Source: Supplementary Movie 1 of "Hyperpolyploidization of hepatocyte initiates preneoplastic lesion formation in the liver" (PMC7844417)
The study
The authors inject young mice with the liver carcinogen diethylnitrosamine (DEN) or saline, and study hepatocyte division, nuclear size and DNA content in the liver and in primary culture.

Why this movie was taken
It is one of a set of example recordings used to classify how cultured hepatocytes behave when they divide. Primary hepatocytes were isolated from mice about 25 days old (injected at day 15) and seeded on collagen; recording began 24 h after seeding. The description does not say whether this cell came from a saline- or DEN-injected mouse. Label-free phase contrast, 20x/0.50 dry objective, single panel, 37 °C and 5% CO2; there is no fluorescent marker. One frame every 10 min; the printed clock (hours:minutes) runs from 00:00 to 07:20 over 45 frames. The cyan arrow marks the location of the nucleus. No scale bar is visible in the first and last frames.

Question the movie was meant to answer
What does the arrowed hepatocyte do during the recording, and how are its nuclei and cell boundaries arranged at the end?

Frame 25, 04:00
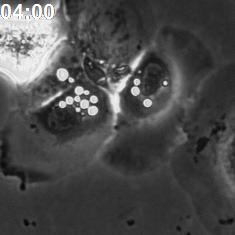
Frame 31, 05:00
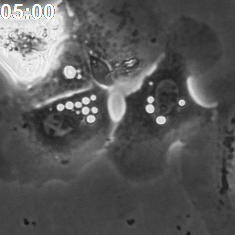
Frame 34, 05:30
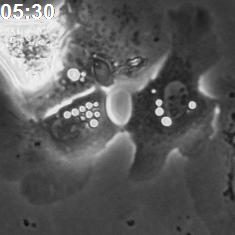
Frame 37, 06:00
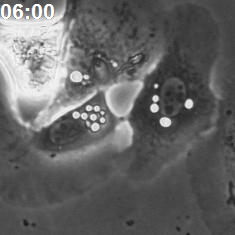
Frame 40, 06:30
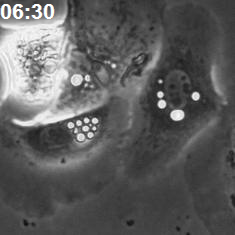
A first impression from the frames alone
Both daughters retract a second time about two hours after furrowing, opening several smooth gaps at once, then respread. Seen: after respreading, the outer daughter develops concave, halo-edged margins at several sites in the same period. One is on its far flank (from 04:30), one on its lower margin (from about 04:40-05:00), and one is the oval compartment on the division side (04:40-05:30). The inner daughter's front draws in by 05:10-05:20. The gaps then shrink or fill, and the division gap closes by 06:30. Inference: the oval compartment may be one local result of a cell-wide contractile phase, not a lumen built specifically at the cytokinesis site. The notes treat these gaps separately. Biphasic post-mitotic spreading would be a different cell behaviour from a lumen attempt. Alternatives are ordinary migration or pulling by the crowded neighbours.

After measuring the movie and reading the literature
Tethered sister cells crawl apart, then let go
In the one division filmed, the gaps around two new liver cells are not a second whole-cell contraction: one sister shifts away while a thin dotted strand still seems to join the pair, and the gap between them fills in after the strand disappears about three and a half hours after furrowing.

The tests that would prove the mechanism cannot be run: there is one division, no bridge marker and no force measurement. One independent check, lipid-droplet separation, did not support sisters moving apart before release.

After furrowing at 02:30 both daughters respread by about 04:20. The first reader saw smooth gaps open around them and suggested a second, cell-wide contraction.

The gaps are real and coexist around 04:50-05:40; drift and repeated frames do not explain them. But only 1 of 4 named sites is a clear retraction. At the far flank the cell edge advances, from x=173 at frame 26 to 214 at frame 40; the gap is a lagging stretch between two lobes. The lower notch fills outward too. The inner daughter's front stays, then advances, with no dip in visible area.

The outer daughter's sister-facing side does withdraw, by about 15 px at the oval and 30 px lower down. Its total area dips 9% between frames 30 and 34, about 1.6 assumed errors. That side loses about 1,600 px while the opposite flank gains about 860. This is a cell shifting to one side, not contracting all round.

Close views show a strand with a dark dot between the daughters from 05:20 to 06:00, with the oval above and an open bay below. A dot lies on the boundary from 03:20. At 06:10 the strand is gone, the inner tip is blunt and a dot sits on the outer daughter; then the gap fills. I infer a midbody and bridge. Darkness alone would not identify it, since up to 11% of random places score as high. Hand-marked nuclei move apart from 101 to 125 px by 06:10, but droplet clusters separate only afterwards. Passive pushing by neighbours and a brief lumen remain possible.

None of 4 other divisions viewed shows the sequence, but only 1 of them completed. A similar oval gap sits beside a cell before it divides in Movie 2.

The source paper gives outcome fractions, fixed bridges and bridge lengths (Fig. 1i, Fig. 5, Supplementary Fig. 5), and mentions daughters pulling on uncut bridges, but not this event. Daughters migrating apart on a tensed bridge is known. What might be new is small: a related study gives 20-40 min for bridges in normal hepatocyte division and 1-4 h in failures, while this one division, labelled complete, seems tethered for over 3 h.

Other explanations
(a) Cell-wide second contractile phase (first reader), about 8%. For: gaps coexist; outer area dips 9%. Against: dip is about 1.6 assumed errors and lies on one side; edges at 3 of 4 sites move outward; 1 of 2 daughters shows no dip.
(b) Lumen or canaliculus attempt, about 7%. For: smooth oval beside the strand; in f31-37 it is closed below. Against: it borders neighbours at the top, has an open bay below the strand, and is overgrown within about 30 min of release. No apical marker, so not excluded.
(c) Passive displacement or pulling by neighbours, about 15%, possibly contributory. For: the bright upper-left cell presses in from about 05:30 and droplet separation is flat before release. Against: the outer cell's flank advance starts by f26-28.
(d) Optics: halo exaggerates gap brightness and width, but coherent edge movement over many frames is not explained by it. Not the sole cause.

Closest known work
Nearest: PMC9730121 (opened), a review: daughters migrate apart while respreading and pull on the bridge, and abscission follows a drop in tension. Same: sisters apart on a tether, then release. Differs: fibroblasts and HeLa with markers and force measurement; there HeLa daughters stop moving apart about 10 min before abscission, whereas nuclear distance here rises up to release.
PMC5740157 (opened): same culture type, time-lapse; bridge visible about 20-40 min in normal cytokinesis, 1-4 h in abscission failure.
PMC5823655 (opened): migration-driven bridge rupture in re-adhering fibroblasts.
PMC7614879 (opened): respreading area and asymmetry in MCF10A; no second retraction in the passages read.
Left as new: only a possible long tether (over 3 h) in one hepatocyte division labelled complete.

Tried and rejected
Half-maximum tracking of the division gap jumped between halo ring and edge at f33-34; replaced by steepest-gradient edges, used only for f27-37. Flank tracker locks onto a droplet after f40. Thresholded oval area merges with the neighbour's halo; not used. Dot-darkness test against random places: 0-11% match, not decisive. Droplet-cluster separation: flat before release, against my reading, though droplet counts change between frames. My earlier use of Movie 3 f78-128 as non-dividing cells is withdrawn: their division history was not checked.

